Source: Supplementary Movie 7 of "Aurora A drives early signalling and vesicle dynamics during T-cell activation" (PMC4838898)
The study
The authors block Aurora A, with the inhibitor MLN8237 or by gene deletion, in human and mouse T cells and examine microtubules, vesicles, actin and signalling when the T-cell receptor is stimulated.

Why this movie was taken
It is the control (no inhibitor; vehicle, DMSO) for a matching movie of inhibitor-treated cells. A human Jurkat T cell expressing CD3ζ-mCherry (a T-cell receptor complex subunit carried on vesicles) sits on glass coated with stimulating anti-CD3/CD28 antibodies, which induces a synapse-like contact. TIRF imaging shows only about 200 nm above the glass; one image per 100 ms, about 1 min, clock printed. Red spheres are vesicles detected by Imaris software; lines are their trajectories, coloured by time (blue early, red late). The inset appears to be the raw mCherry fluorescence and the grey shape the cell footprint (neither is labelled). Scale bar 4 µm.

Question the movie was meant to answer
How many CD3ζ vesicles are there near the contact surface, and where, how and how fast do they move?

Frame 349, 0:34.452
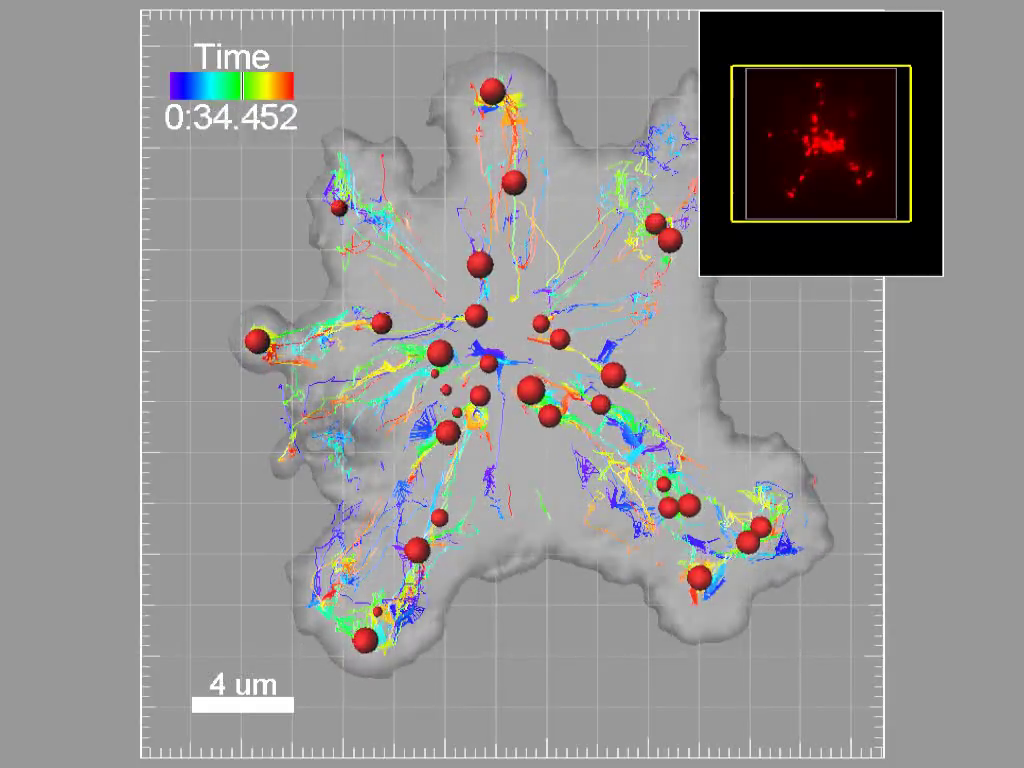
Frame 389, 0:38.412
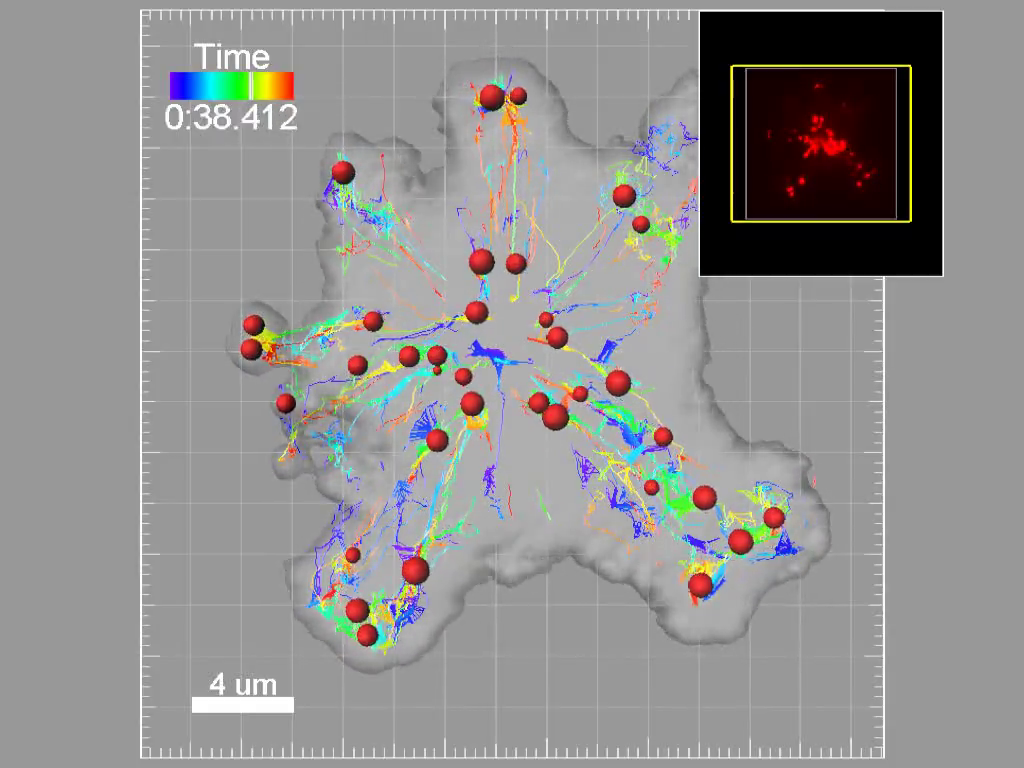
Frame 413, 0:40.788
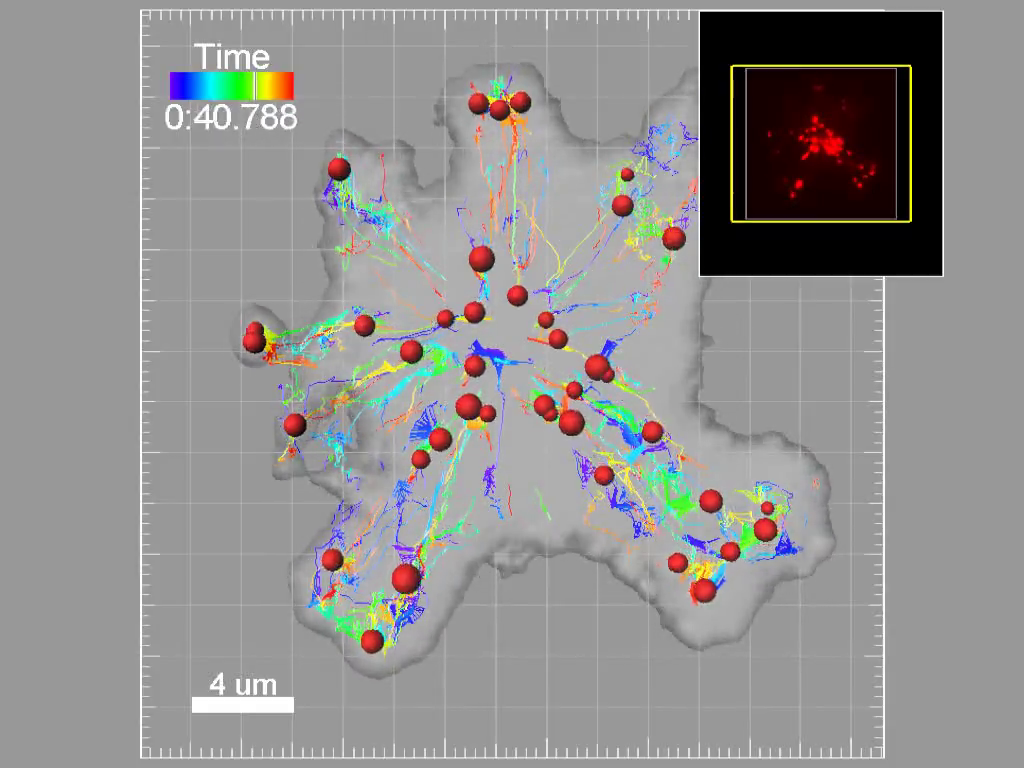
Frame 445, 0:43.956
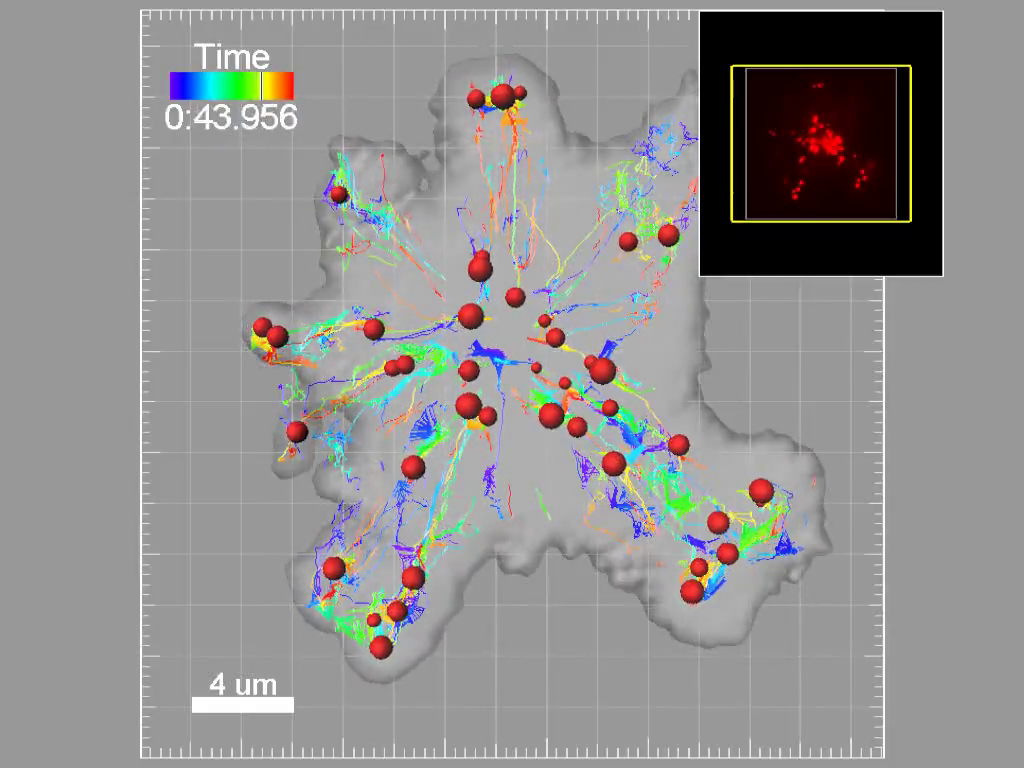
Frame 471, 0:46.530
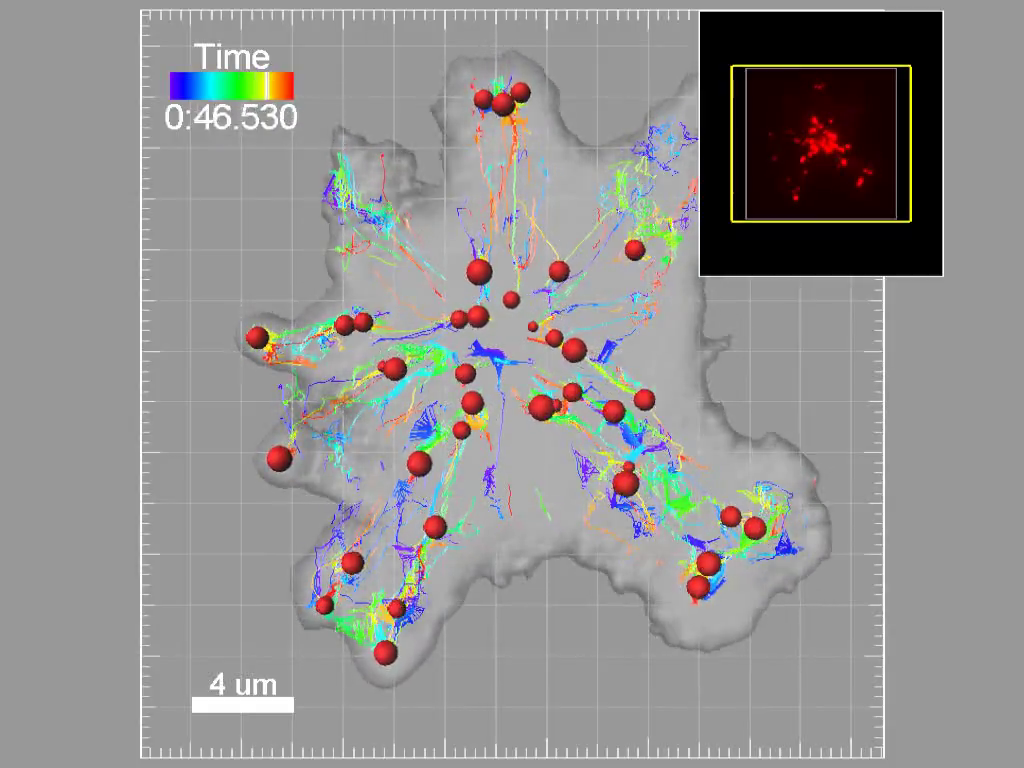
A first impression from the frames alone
One vesicle may make a 20-second round trip: in from the top lobe, a long dwell, then back out. The vesicle leaving the top lobe's tip at about 0:33 runs inward, creeps the last part and sits almost fixed above the centre from about frame 412 to 499 (roughly 8-9 s). In frame 515 a similar spot lies about 1 µm farther out. In frames 529-549 it is well up the top lobe, near where the trip began. The notes treat the inward delivery and the late outward run as separate events. If they are one vesicle, inward delivery is a reversible stop in a shuttle cycle and CD3ζ cargo is returned to the periphery. Identity is uncertain because of a detection gap near 0:37 and crowded neighbours at 0:50-0:52.

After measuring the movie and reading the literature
One receptor vesicle goes in, parks, comes back
In one stimulated T cell, one vesicle carrying a T-cell receptor subunit can be followed from a lobe of the cell to near the centre, where it sits for about nine seconds and then runs most of the way back along nearly the same path, which looks like ordinary stop-and-reverse vesicle transport.

First, what is missing: nothing in this movie tests cause (no microtubule or motor marker), cargo fate, or frequency, and the return to the lobe tip is unproven. The claim kept is narrow: 1 vesicle, in 1 cell, goes in, parks and comes most of the way back.

It leaves the top lobe at 0:33, runs inward 4.6 µm at 2.3 µm/s, slows, creeps and parks at 0:40.8. It moves only 0.16 µm net in 9.1 s, starts outward at 0:50, pauses about half a second and runs 3.8 µm at 2.4 µm/s. Of 103 sampled frames four lack a sphere, and no other detected sphere comes within 1.09 µm before 0:53.5 (images).

The strongest test is the small raw-fluorescence inset, registered to the spheres. Its kymograph shows one unbroken streak: in, flat, out. In both detection gaps the raw spot is still there, and patches show the parked spot itself moving off.

Several measurements do not help. Brightness wanders, dips at frame 509 and is roughly 20-40% higher outward than inward at matched positions; sphere size shrinks and recovers during the dwell; a faint patch sits beside the parking site before arrival and after departure. Partial fission or exchange with that patch is therefore not excluded.

At 0:53.5-0:54.3, 1.3-2.0 µm short of the start, the vesicle merges with a dimmer one. Afterwards the brighter spot goes back inward and the dimmer one outward. Who is who cannot be told, and no release is visible.

The same trip with identity held was found in 0 of 2 other movies. One untreated mouse cell in movie 9 shows the mirror image, out-dwell-in. The inhibitor movie gives no test, because my census missed the known event.

The paper describes vesicles entering and leaving the TIRF plane, some moving toward the centrosome; it plots this cell's tracks in Fig. 4c but reports only track number and mean speed. Runs, pauses and reversals are well established and can arise from dynein and kinesin on one vesicle without a regulator. Synapse reviews assign inward traffic to dynein and outward to kinesin-1, and TCRζ recycling is known.

Seen: one vesicle very probably goes in, parks and comes most of the way back. Inferred: microtubule motors. Untested: a shuttle cycle or cargo return. The modest caution is that an inward run is not by itself a delivery, and that a mean speed mixes parked and running phases.

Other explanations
1. Parked vesicle vanishes (fusion or leaving the TIRF layer) and another starts outward. For: dimming at 509, brightness mismatch, faint neighbour. Against: raw signal continuous at 503-513 and no separate spot appears. About 7%.
2. Fission or exchange at the parking site. For: residual ROI about 100-120 after against 60-76 before; brightness not conserved. Against: a faint patch was already beside the site at 385-399, before arrival, and the departing spot was not dimmer beyond the brief dip. About 15%; compatible with the main reading for the bright part.
3. Fusion or exchange with the faint patch during the dwell, making the outward spot a composite. For: outward spot brighter at matched positions. Not tested. About 10%; overlaps with 2.
4. Identity swap at the 0:37 gap. Against: raw spot visible in all three frames, moved about 0.1 µm. Under 2%.
5. Imaris or rendering artefact. Against: seen in the raw inset. Under 2%.
6. Surface receptor cluster on actin flow. Against: 2.3 µm/s both ways is much faster than retrograde actin flow (established knowledge). Under 3%.
7. Drift. Against: neighbouring parked spots stay put. Negligible.
8. Regulated shuttle cycle. One event cannot separate it from stochastic reversal. About 10%.

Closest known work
Nearest opened: PMC4838898 (source): same cell and tracks; reports motion toward the centre, not the reversal. What is left as new is only one followed in-park-out example for a CD3ζ vesicle.
PMC10662051 (opened in passages): vesicles with dynein and kinesin-3 show runs, pauses and reversals without regulators; same pattern, but reconstituted in vitro.
PMC5992405 (opened in passages): synapse review; dynein moves vesicles toward the centrosome to allow recycling, kinesin-1 carries traffic outward. Same principle; no single-vesicle round trip in those passages.
PMC3167862 (opened in passages): GFP-Rab5 endosomes in HeLa/RPE switch between runs and rests, longest passages at 1-2 µm/s; direction switches infrequent in that study. Different cell and cargo.
PMC6763463 (opened in passages): TCRζ recycles through Rab5 then Rab11a endosomes to the Jurkat synapse; same cargo, population recycling and fusion events.
PMC7916135 (opened in passages): LAT retrograde and anterograde routes; different cargo, images every 5 s.
PMC9845747 and PMC12936205: abstracts only, not opened; bidirectional stop-and-go endosome motion, and outward-moving surface microclusters.

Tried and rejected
A first greedy track with a loose gate jumped to a neighbour at the 0:37 gap; its later numbers in a check were discarded and redone with a lane limit. That limit was set after seeing the raw kymograph, so the raw streak, not the linking, is the independent evidence. Two automatic round-trip censuses listed 4-5 control and 0-2 inhibitor candidates but missed the known trip, failing their own positive control; no frequency is claimed. Hue of the drawn Imaris lines could not show whether Imaris linked the two legs. Movie 8 inset projections were unreadable from saturated scaling. Intensity could not tell who is who after 0:54, since summed brightness is not conserved.

